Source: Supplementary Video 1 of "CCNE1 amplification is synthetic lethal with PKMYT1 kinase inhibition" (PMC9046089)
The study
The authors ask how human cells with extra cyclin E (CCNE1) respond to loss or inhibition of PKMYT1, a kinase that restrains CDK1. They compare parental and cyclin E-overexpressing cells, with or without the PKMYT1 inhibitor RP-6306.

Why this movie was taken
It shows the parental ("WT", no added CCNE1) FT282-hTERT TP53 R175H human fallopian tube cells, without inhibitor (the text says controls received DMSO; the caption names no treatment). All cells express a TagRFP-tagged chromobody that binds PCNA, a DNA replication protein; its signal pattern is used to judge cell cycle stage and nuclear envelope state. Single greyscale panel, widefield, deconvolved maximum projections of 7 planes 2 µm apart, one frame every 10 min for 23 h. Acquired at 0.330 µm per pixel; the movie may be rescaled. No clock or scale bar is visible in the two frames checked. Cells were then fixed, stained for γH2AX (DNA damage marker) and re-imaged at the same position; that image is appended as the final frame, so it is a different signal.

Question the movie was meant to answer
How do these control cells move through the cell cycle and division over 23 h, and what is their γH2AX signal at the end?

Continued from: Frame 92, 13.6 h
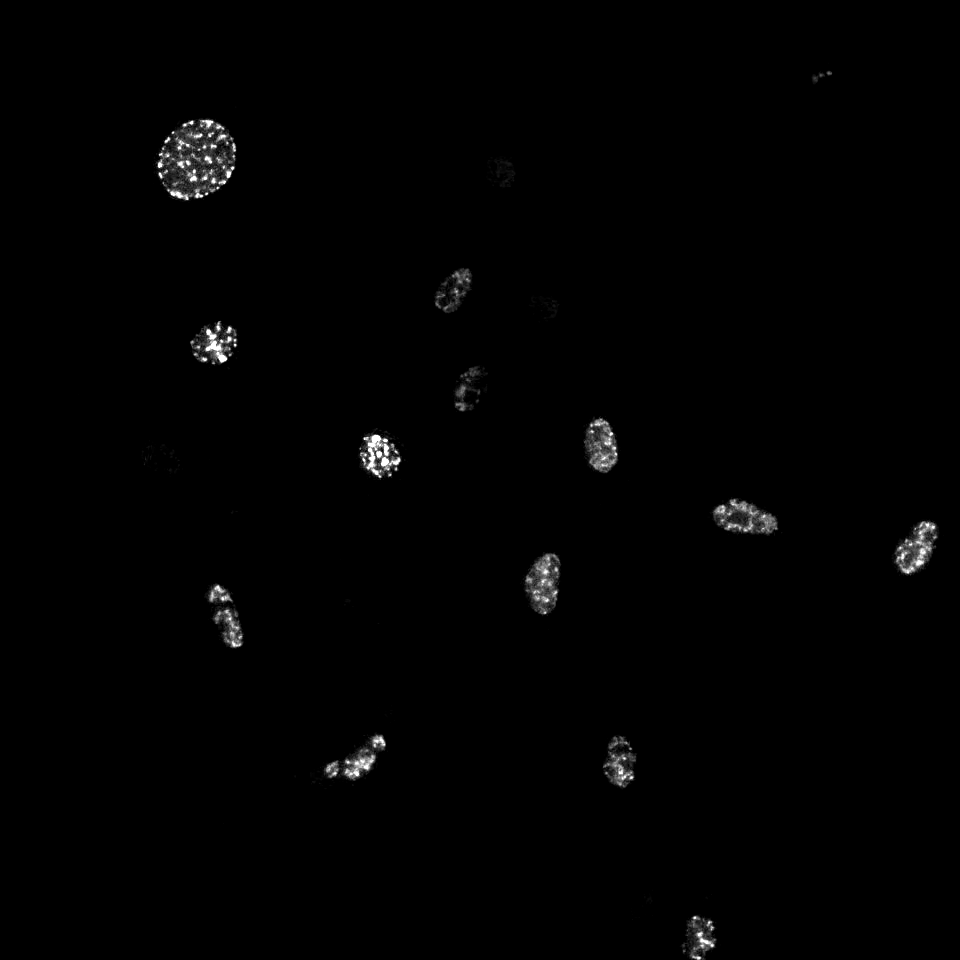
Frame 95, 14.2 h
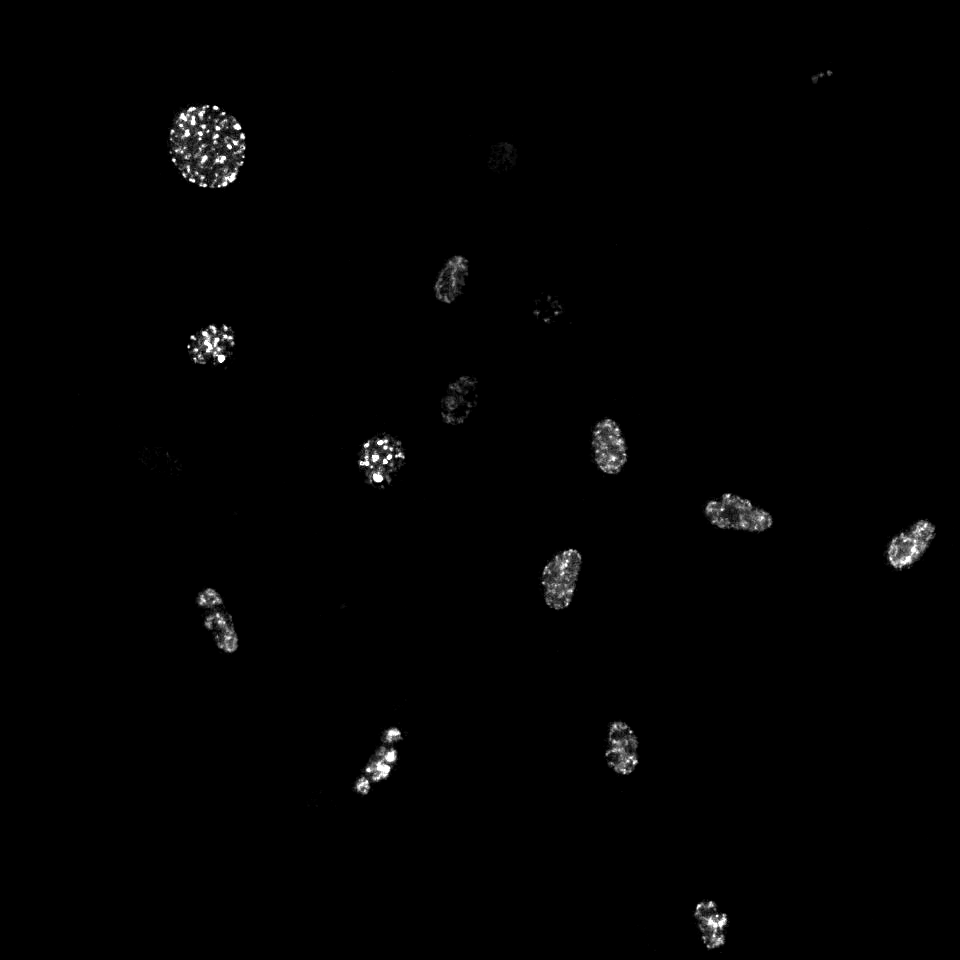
One more cell probably leaves G1. A very faint nucleus, to the right of the pair of dim replicating nuclei, shows almost no PCNA structure through 14.0 h, then carries a scatter of small foci at 14.2 h. That abrupt step fits the first origins firing and clamps loading, but it rests on a single time point. It and the lower of the two dim nuclei are the daughters of the 5.3 h mitosis, so these sisters enter S about 1.5 h apart. The equally faint nucleus above it stays dim, without clear foci.

The small sisters, now about 9 h into S, are moving deeper into late replication. In the lower one, crowded clusters separate into fewer rounded foci against a darker nucleoplasm, as expected when most forks have finished and the rest work within heterochromatic domains. Neither has become even, so G2 has not begun. The large edge nucleus also shows coarser, more discrete foci.

The chain of lobes holds together with bright clusters in every lobe, again favouring replication over apoptosis. The other S-phase nuclei change little, and no cell divides.

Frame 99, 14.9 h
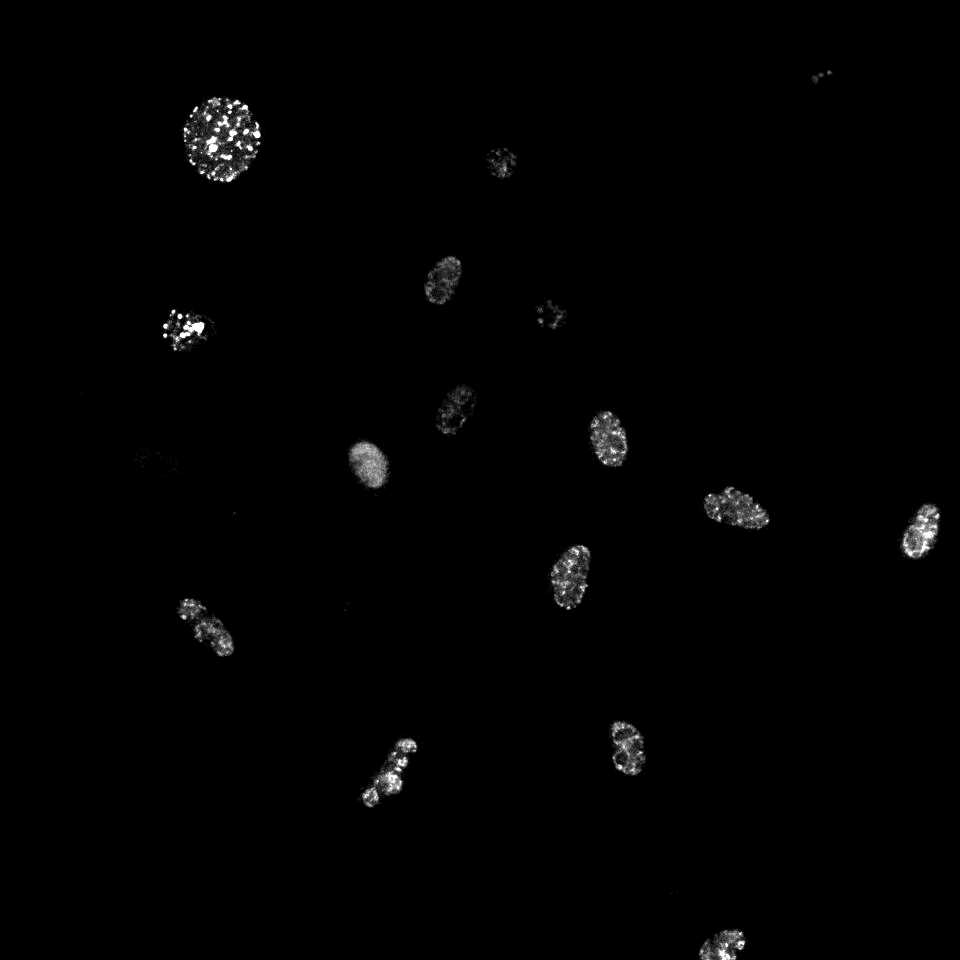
The lower small sister finishes S phase and enters G2. Its remaining large foci vanish in turn: about eight at 14.4 h, three or four at 14.5 h, one at 14.7 h and none at 14.9 h. Meanwhile its nucleoplasm brightens into an even haze, as expected if the last heterochromatic forks terminate and clamps, probably unloaded by ATAD5 (PMC6546911), return to the soluble pool. Its S phase lasted roughly 9.5 h, but this final clearance took only about 30 minutes. PCNA stays confined to the nucleus, so the cell has not entered mitosis. Its presumed sister still holds bright late clusters, so the two have drifted apart after near-synchronous S entry.

At the other end of S, the faint upper nucleus gains foci by 14.5 h and brightens, so it starts replicating. It is the sister of the upper elongated nucleus, both born at 2.4 h, but enters S about 2 h later, after a G1 of roughly 10 h. The nucleus below keeps its foci, supporting the tentative S entry at 14.2 h. The large edge nucleus keeps numerous coarse foci and continues replicating.

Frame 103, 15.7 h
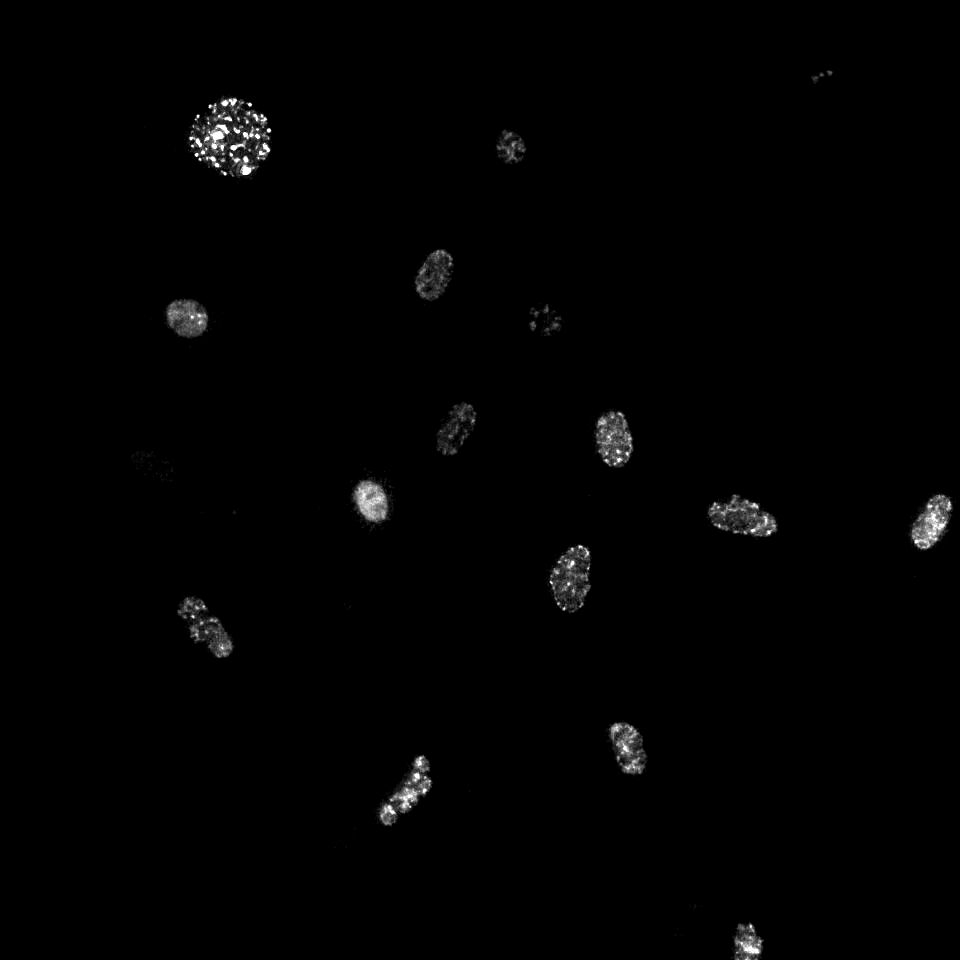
The second small sister is now almost through S phase. Its crowded late clusters thin to about ten round foci by 15.3 h and to a few by 15.7 h, while its nucleoplasm fills with even PCNA, so soluble clamps are probably returning as the last heterochromatic forks finish. After about 10 h in S, it trails its presumed sister by nearly an hour, a modest drift for cells that started together.

The first sister stays even until about 15.5 h, then its nucleus shrinks and brightens, with a faint haze around it at 15.7 h. This could be the cell rounding toward mitosis, with PCNA beginning to leak through a weakening envelope. Because most PCNA is still nuclear, breakdown is not established, and out-of-focus light from a taller cell could give the same haze. Mitosis now would mean a G2 of well under an hour.

The large edge nucleus keeps coarse, bright foci and is still replicating. The chain of lobes also keeps its foci.

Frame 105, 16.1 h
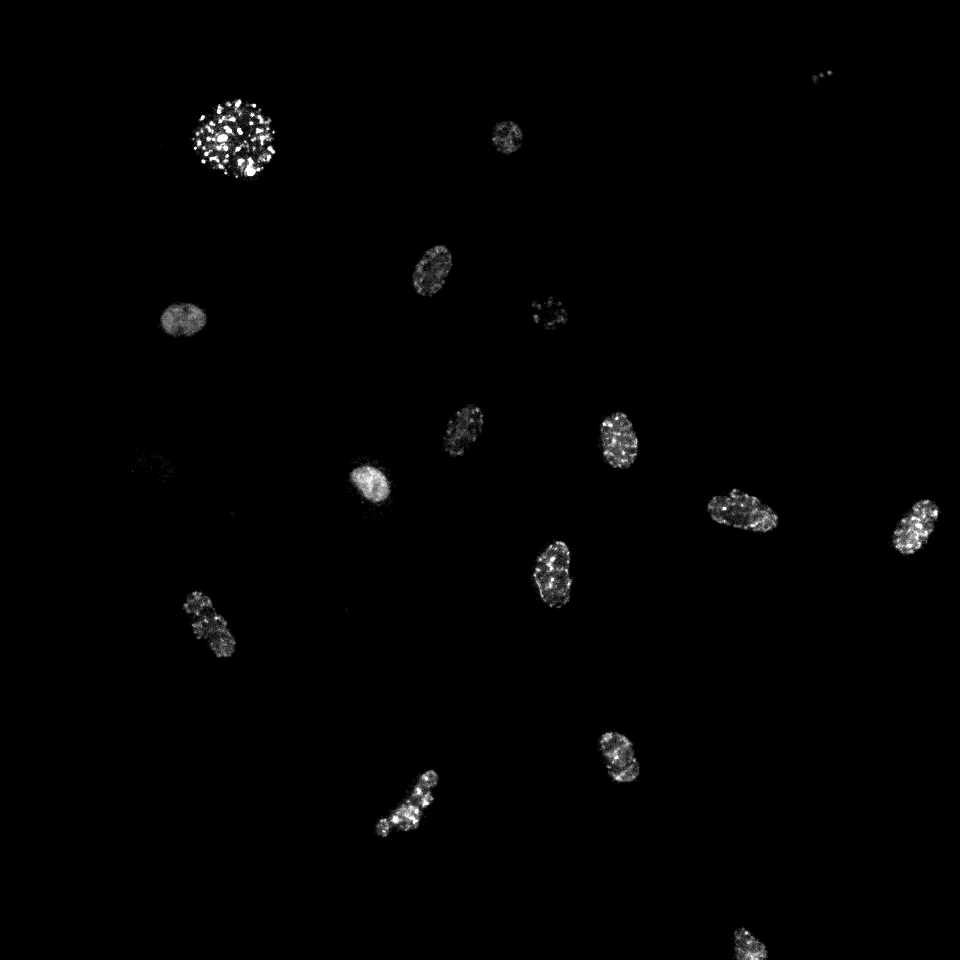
The second small sister finishes S phase. Its last two or three foci, still present at 15.7 h, are gone by 15.9 h, and PCNA stays even at 16.1 h, so the final heterochromatic forks have probably terminated and released their clamps. Its S phase lasted about 10.5 h, and it enters G2 just under an hour after its presumed sister.

That first sister has not entered mitosis. Its PCNA remains bright and nuclear with a faint halo, and the nucleus still has a defined outline and darker internal areas, probably nucleoli. Envelope breakdown normally releases PCNA within minutes, so this persistence weakens my suggestion of leakage at 15.7 h; a taller cell with out-of-focus light fits better. CDK1 is probably still restrained, although late G2 or prophase remains possible.

The formerly lobed nucleus, now smooth and elongated near the centre and about 8 h into S, gathers PCNA into brighter internal clusters while keeping its rim foci, as expected when replication reaches perinucleolar and peripheral chromatin in mid-S. The large edge nucleus is still replicating, and no cell divides.

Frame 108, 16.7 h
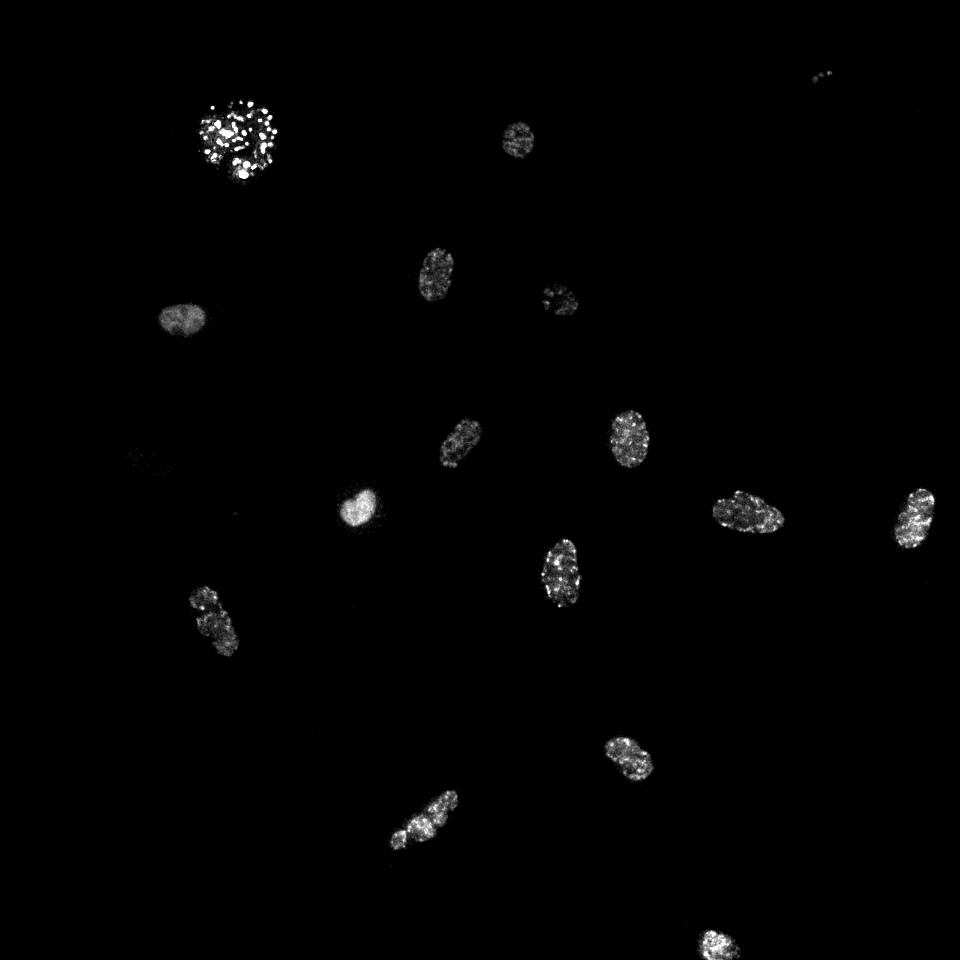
The first small sister is still held in G2, about 1.5 h after finishing S phase, with an intact nuclear envelope. Its nucleus is compact and bright at 16.3 h, spreads into a larger, dimmer oval without a halo at 16.5 h, then compacts again into a kidney shape with the halo back. Mitotic envelope breakdown would not reverse like this, so the changes probably reflect the cell rounding up and flattening again, perhaps as it migrates. This further weakens the 15.7 h leakage reading, and compaction alone is a poor sign of mitosis here. The second sister also stays even, with dark nucleoli, consistent with G2 and CDK1 still restrained.

The large edge nucleus moves deeper into late S: its foci become fewer, larger and rounder, with dark gaps opening between them, as expected when the remaining forks concentrate in heterochromatin. The central elongated nucleus resolves its internal clusters into more separate foci and keeps its beaded rim, fitting progress beyond mid-S. The chain of lobes is still replicating, and no cell divides.

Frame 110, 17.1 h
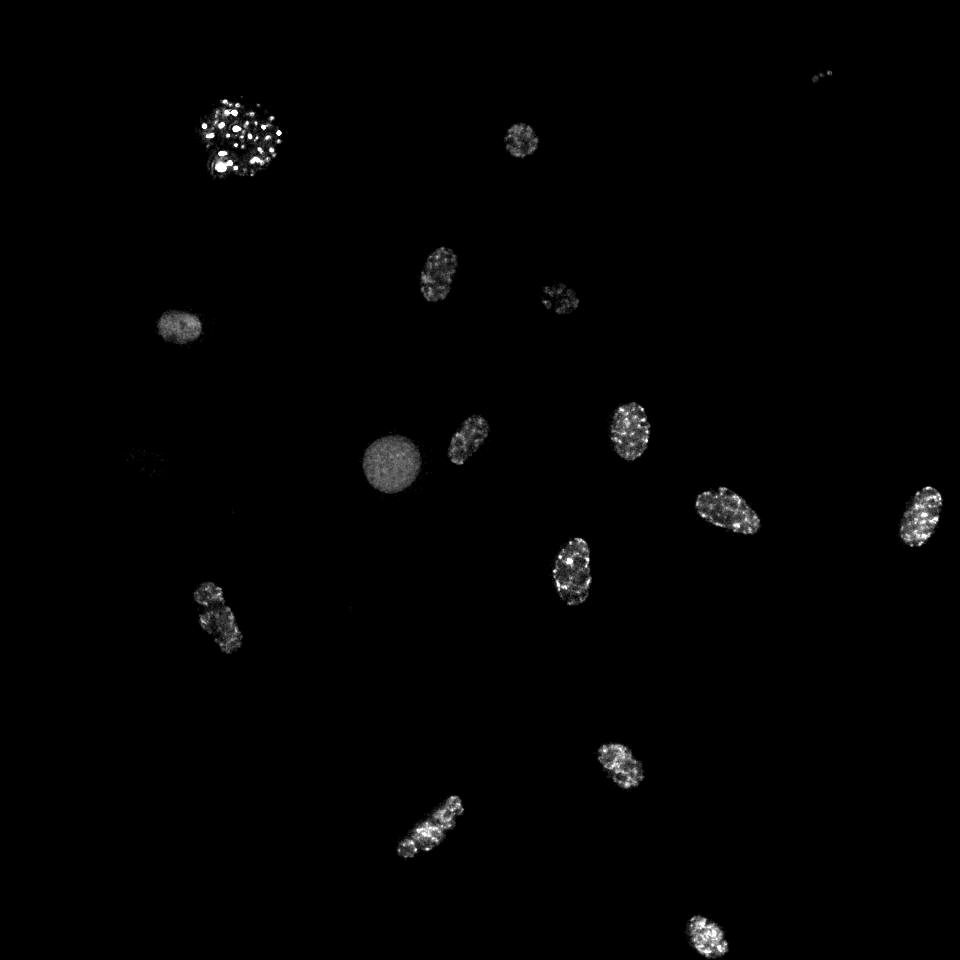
The first small sister enters mitosis, about 1.7 h after its last replication foci disappeared. Its bright, kidney-shaped nucleus at 16.7 h gives way to a blurred core with a wide halo at 16.9 h, then to a dimmer, even disc at 17.1 h. CDK1 has probably escaped PKMYT1/WEE1 restraint, so the nuclear envelope has broken down and PCNA has spread through the rounded cell. Replication finished well beforehand, the order this brake protects; HeLa cells with the same kind of PCNA probe spend about 2.1 h in G2 (PMC3447815). The earlier compaction and halo may therefore have been premitotic rounding rather than the migration I suggested, although the envelope clearly held until after 16.7 h.

The second sister, which left S phase nearly an hour later, keeps even PCNA inside an intact nucleus, so it remains in G2.

The large edge nucleus has fewer, well-separated bright foci, as expected deeper in late S. The central elongated nucleus keeps rim foci and one prominent internal cluster, and the chain of lobes still replicates.

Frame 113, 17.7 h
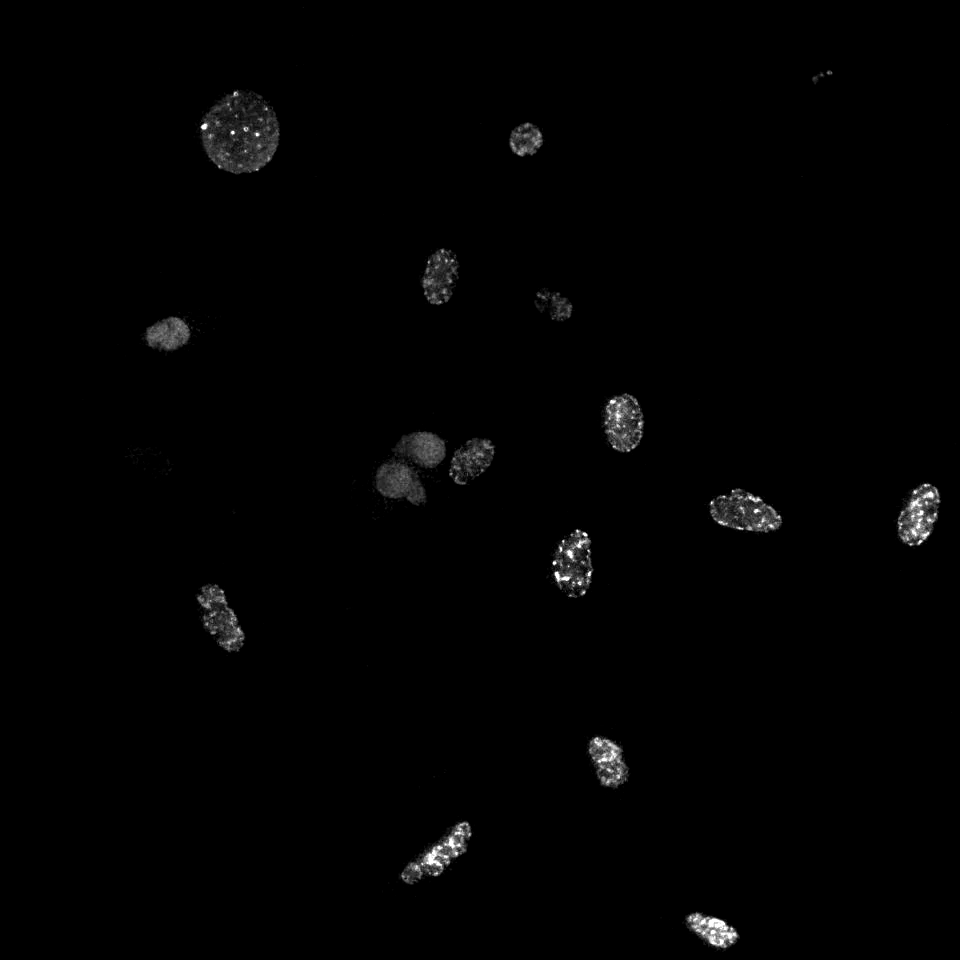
The first small sister completes anaphase and begins cytokinesis. Its PCNA stays spread through a round cell until 17.3 h, the cell is elongated with a waist at 17.5 h, and two similar-sized bodies have separated by 17.7 h. APC/C has presumably destroyed cyclin B, so CDK1 falls and the actomyosin ring can constrict. Envelope breakdown to cleavage took about 30 to 40 minutes, a normal-looking mitosis. Each daughter has a dimmer bulge, probably cytoplasm from cortical blebbing, so PCNA may not yet be fully nuclear.

The large edge nucleus is approaching the end of S phase, after almost 15 h. Its roughly 50 foci at 16.9 h fall to about 20 by 17.5 h and about 15 by 17.7 h, while even PCNA fills the nucleoplasm, as expected when the last heterochromatic forks finish and release their clamps.

The second sister remains in G2 with an intact nucleus, about 1.5 h after S. The central elongated nucleus gains internal clusters, moving toward late S.

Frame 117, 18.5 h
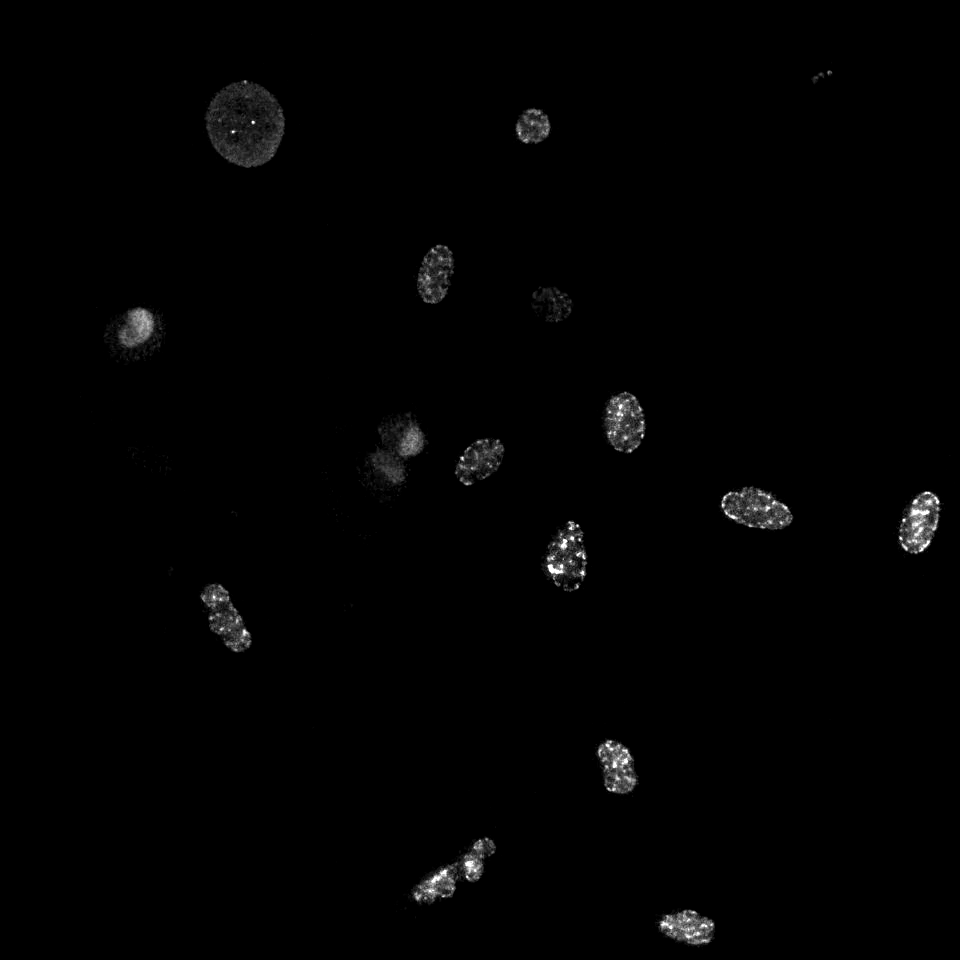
The first sister's daughters are exiting mitosis and probably rebuilding their nuclei. By 18.5 h each has a brighter body within a dimmer, cell-sized haze, as expected when a re-formed envelope imports PCNA and chromobody again. Both also dim, perhaps because the cells flatten or unbound chromobody is lost. Their bulges at 17.7 h are therefore best read as transient cytoplasm.

The second sister stays even and intact through 18.3 h, then becomes compact and bright with a halo at 18.5 h, about 2.2 h after S. Its sister showed this about an hour before envelope breakdown, so it may be rounding for mitosis, but PCNA is still mainly nuclear.

The large edge nucleus has nearly finished S: it drops to two persistent internal foci and a faint rim focus, which may be slow heterochromatic forks or retained clamps. The central elongated nucleus, now in late S, keeps its large cluster among fewer foci. The chain of lobes pulls into two clumps, both still carrying foci, so its fragments are only loosely joined.

